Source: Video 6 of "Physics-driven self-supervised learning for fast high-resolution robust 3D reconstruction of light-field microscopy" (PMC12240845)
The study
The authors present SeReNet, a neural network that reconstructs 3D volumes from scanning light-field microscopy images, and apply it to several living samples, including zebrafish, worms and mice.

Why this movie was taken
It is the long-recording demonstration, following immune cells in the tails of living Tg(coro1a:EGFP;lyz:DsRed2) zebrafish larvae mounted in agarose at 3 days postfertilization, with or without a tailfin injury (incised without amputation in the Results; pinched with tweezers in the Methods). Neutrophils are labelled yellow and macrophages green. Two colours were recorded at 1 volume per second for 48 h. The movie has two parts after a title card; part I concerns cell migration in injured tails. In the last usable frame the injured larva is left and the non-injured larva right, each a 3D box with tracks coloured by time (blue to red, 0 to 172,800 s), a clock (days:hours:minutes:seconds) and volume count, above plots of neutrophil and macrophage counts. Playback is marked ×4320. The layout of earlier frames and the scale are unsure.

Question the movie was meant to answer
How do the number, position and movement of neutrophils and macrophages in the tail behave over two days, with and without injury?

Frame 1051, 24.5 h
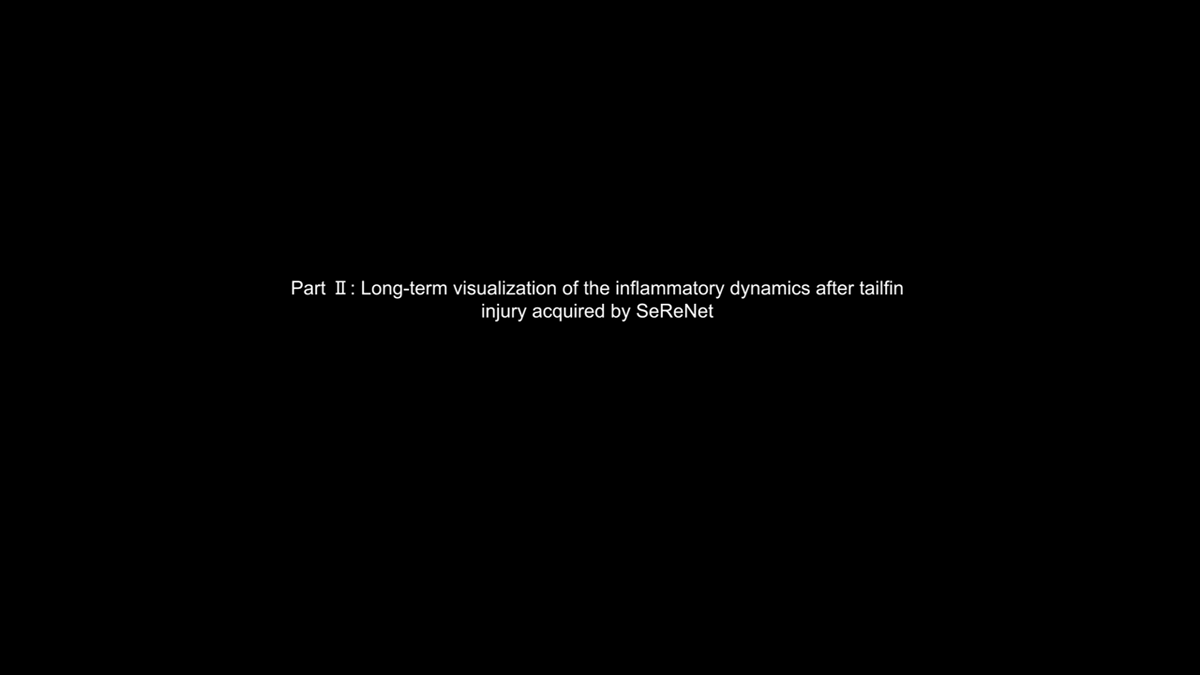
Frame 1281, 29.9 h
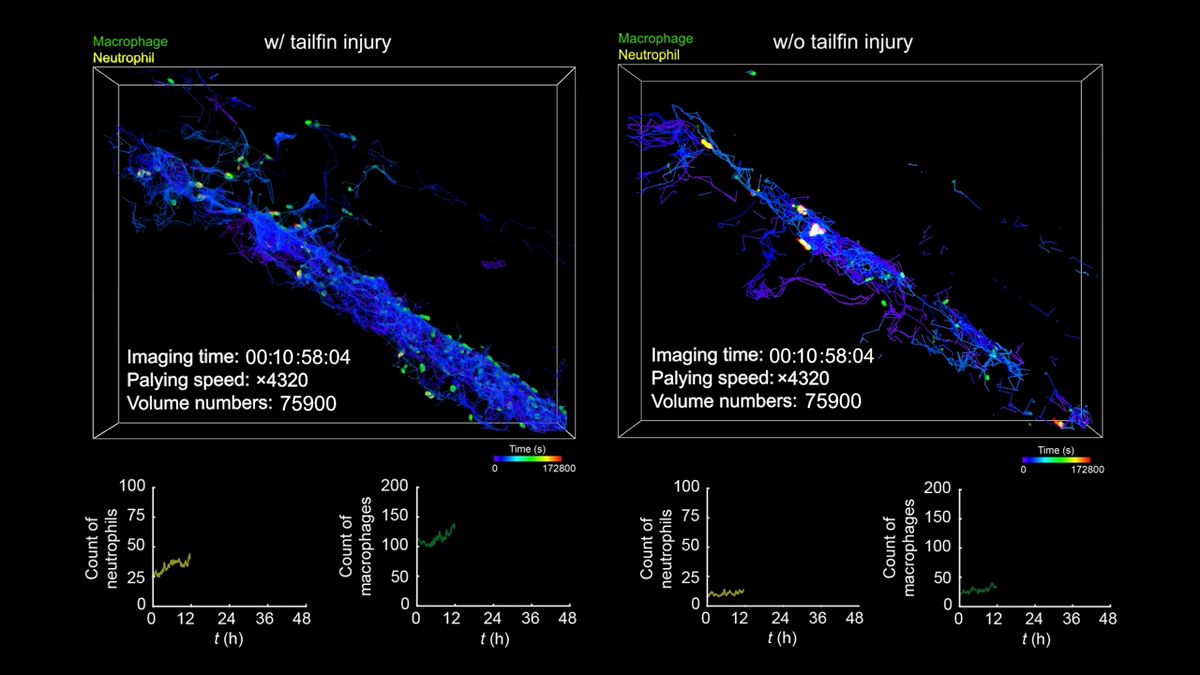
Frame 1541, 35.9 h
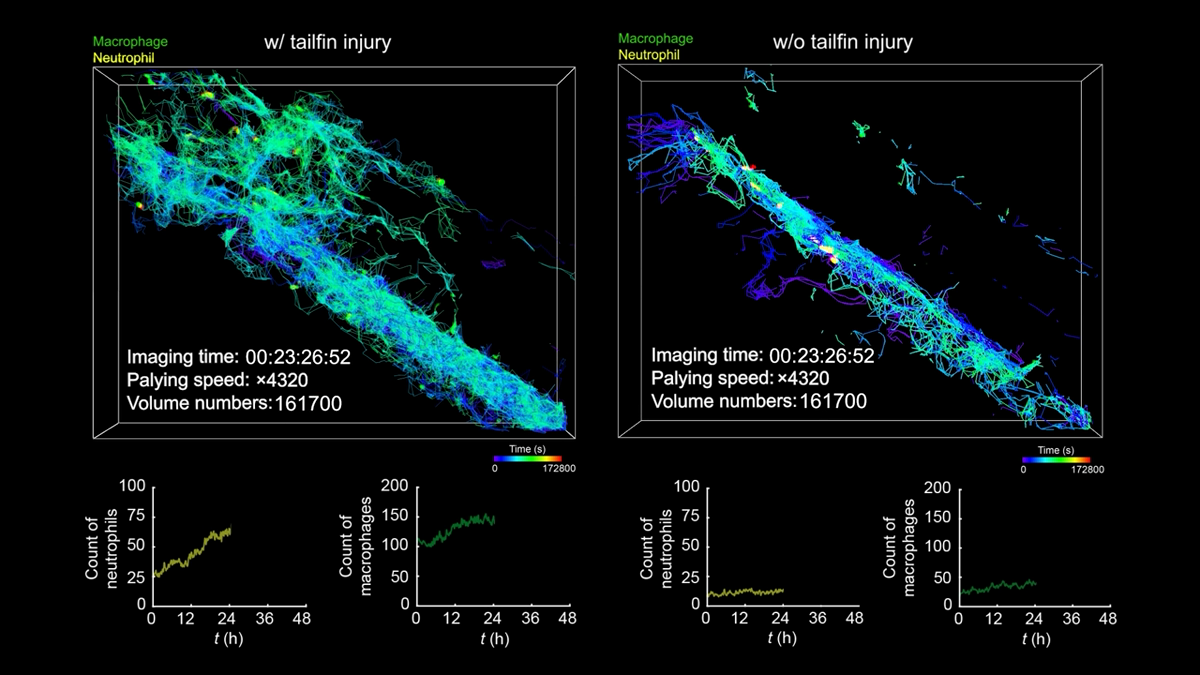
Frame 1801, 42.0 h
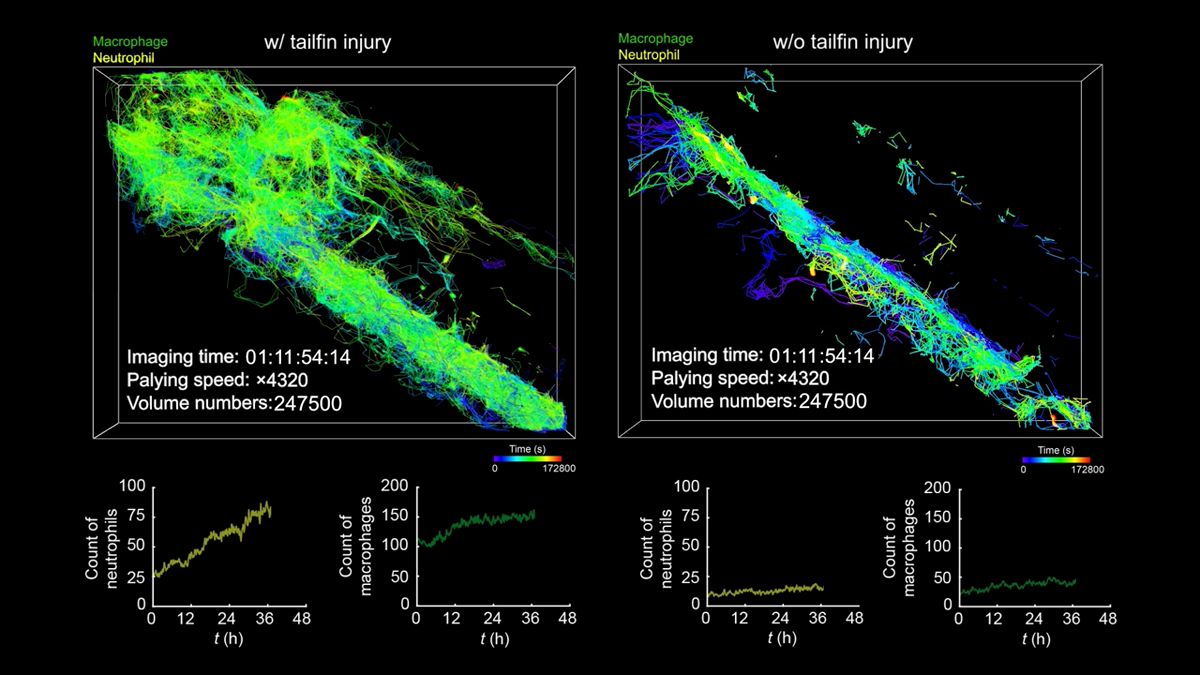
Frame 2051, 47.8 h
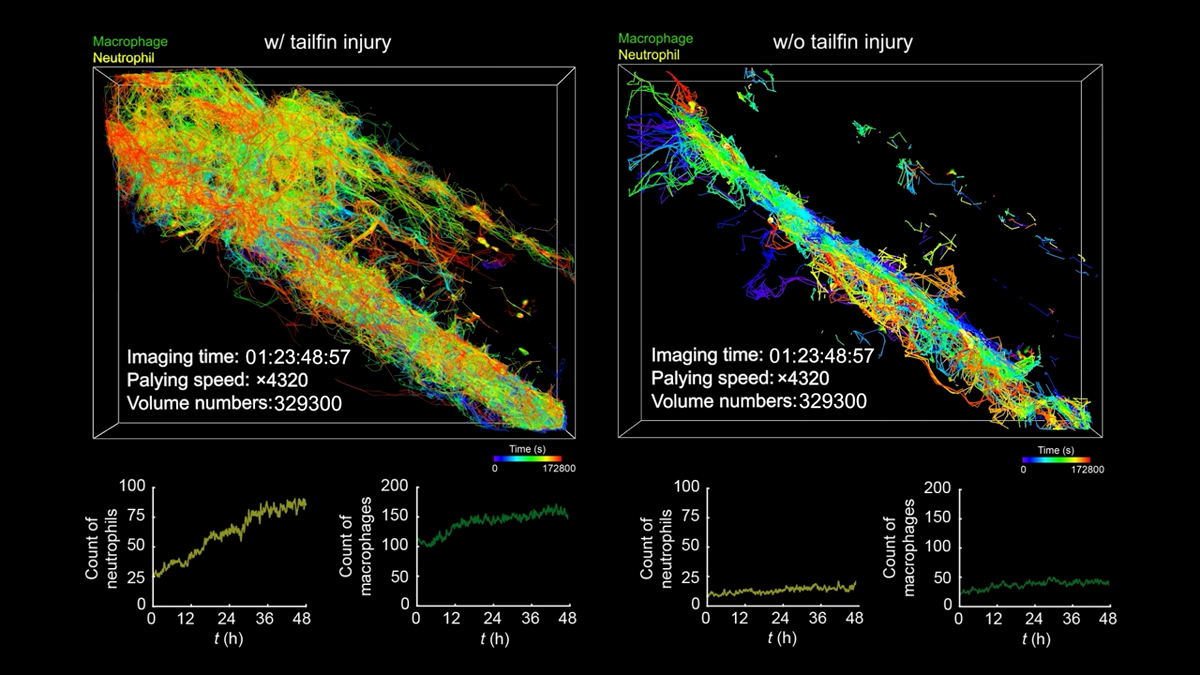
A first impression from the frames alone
Neutrophils keep accumulating for about 36 h and plateau without any resolution phase. Seen: the neutrophil count climbs from about 27 to about 80 by 36 h and the mid-80s at the end, with no fall, while macrophages flatten from about 14 h. Fresh tracks keep refilling the fin-ward network to the last frame. Known: after larval tail transection, neutrophils usually peak within hours and then decline. Inference: the injury, infection, repeated illumination or mounting may sustain cues or emergency granulopoiesis. Reverse migration may also fail to balance supply. The field includes the reservoir, so the count mixes production with recruitment.

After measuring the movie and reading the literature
Neutrophils keep gathering at injured tail for two days
In the one injured zebrafish larva shown, neutrophils at and beyond a tail wound increased for about 30-36 hours and had not declined by 48 hours, whereas after a clean tail cut they usually peak within hours; the source paper plots this rise but does not discuss the missing decline.

After a clean cut to a zebrafish larva's tail, neutrophils usually arrive within hours and then decline: peaks are at 4 h or 6 h. The one injured larva shown here behaves differently. Its plotted neutrophil count climbs from about 27 to 82 by 34-38 h and reaches 86 at the end, without a sustained fall; growth slows after 36 h to about 0.7 cells per hour rather than stopping. A shoulder at 6-8 h may be the ordinary early wave, overtaken by a second rise (inference).

The first reader worried that the field includes the blood-forming band, so the count might mix production with recruitment. I segmented yellow cells in Part I, where no tracks hide them. My count follows the plotted curve (r = 0.96) but recovers only about 36-56% of the cells. Split into separate zones, cells within 120 µm of the wound rise from 4.9 to about 16 and hold, distal cells from 0.9 to 8.4, and band cells go from 9.0 to 9.7 after an early dip; band area does not grow either. The result survives drift correction and a narrower band, but a wider band or larger wound zone gives the band a slight rise, and after drift correction the wound zone eases a little at the end. The gain is thus mainly at and beyond the wound, and unresolved there at 48 h. I could not run this split in the control.

The cause is untested. Light alone is unlikely: the uninjured larva, listed with the same dose, gains about six neutrophils. Development contributes, since that larva still rises 1.6-fold. Expansion of the imaged band is not needed, but turnover is invisible. A severe pinch with persistent cues is the simplest account; infection is not excluded and gives the same continuing rise elsewhere. Net counts cannot separate arrival from failed departure. One larva per condition is shown, and they differ greatly at time zero, although data are called representative of six experiments.

Macrophages rise less in fold terms (1.44) than in the control (1.67), so their growth is not clearly due to injury; Fig. 5m agrees.

The paper already plots the curve (Fig. 5k) and its location (Fig. 5h) and calls the accumulation rapid and the response continuous, without discussing absent resolution in the passages read. It disagrees with itself on wound method and reporter line. Persistence is known in infected and cftr-deficient larvae, and neutrophils stay relatively high at 48 h in one transection study. The observation is sound, already in print, and of modest interest.

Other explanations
1. Wound infection (about 15-20%, untested). For: Lm-infected transections gain neutrophils and macrophages beyond 48 h (PMC6602581), the closest match in shape. Against: only that nothing read in the paper mentions bacteria.
2. Development or lyz:DsRed2 switching on (contributes; about 10% as sole cause). For: control rises x1.6. Against: x3.2 in the injured larva, mainly at the wound; green cells rise too. Mean red intensity is steady at 158-168, but the display saturates (95th percentile 248-255), so this is weak.
3. Light or mounting alone (about 5%). Against: the control, same listed dose, stays low. Injury combined with light is not excluded.
4. Segmentation, drift or gain (about 5% for the rise). Against: three thresholds agree, area and drift-corrected counts agree, and detrended neutrophil and macrophage curves are uncorrelated (r = 0.04). For: the band shifts about 5 px at 24-34 h, near the 27-31 h step, so the step may be partly positional.
5. Emergency granulopoiesis in the imaged band (about 5% as main cause). Against: no clear band expansion. Production with immediate export, or production elsewhere, cannot be seen.

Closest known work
Nearest opened: PMC6602581. Simple-transection and burn wounds lose neutrophils by about 24 h; Lm-infected transections gain neutrophils and macrophages past 48 h, beyond counting. Same: sustained rise at a 3 dpf tail. Differs: deliberate infection, fin-edge cut, counts distal to the vessel loop only.
PMC7604347 (opened): tail transection at 3 dpf peaks at 6 h and falls at 24 and 48 h, but neutrophils stay "relatively high at 48 hpi"; tail transection and heart injury draw on the CHT, and heart injury gave no detectable drop in CHT neutrophils. So a reservoir that looks unchanged has a precedent.
PMC7412881 (opened): wild-type peak 4 h; cftr loss peaks at 8 h and persists through reduced apoptosis and reverse migration. Differs: mutant, 24 h.
PMC6684839, PMC5105072, PMC6020294: titles and openings only (CXCR4 retention; infection-driven myelopoiesis or granulopoiesis).
Left as new: only the 48-h continuous zone split in one pinched larva, partly visible in Fig. 5h.

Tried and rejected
- Whole-field rise as reservoir expansion: not supported; band nearly flat in count and area, though slightly positive with a wider band or a larger wound zone.
- My first band zone overlapped the wound zone (11.6 to 13.4); replaced by exclusive zones (9.0 to 9.7).
- Coarse left/right split: both halves rise; replaced by anatomical zones, because off-band tissue lies in the right half.
- Shared detection jumps: no correlation after detrending.
- Zone count in the control: not possible, tracks hide its cells in Part II; Fig. 5j used by eye.
- Single-cell arrival and departure: not attempted; kept frames are about 24 min apart in Part I, too far for cells at about 0.04 µm/s.
- Track-refill pixel count: inconclusive.

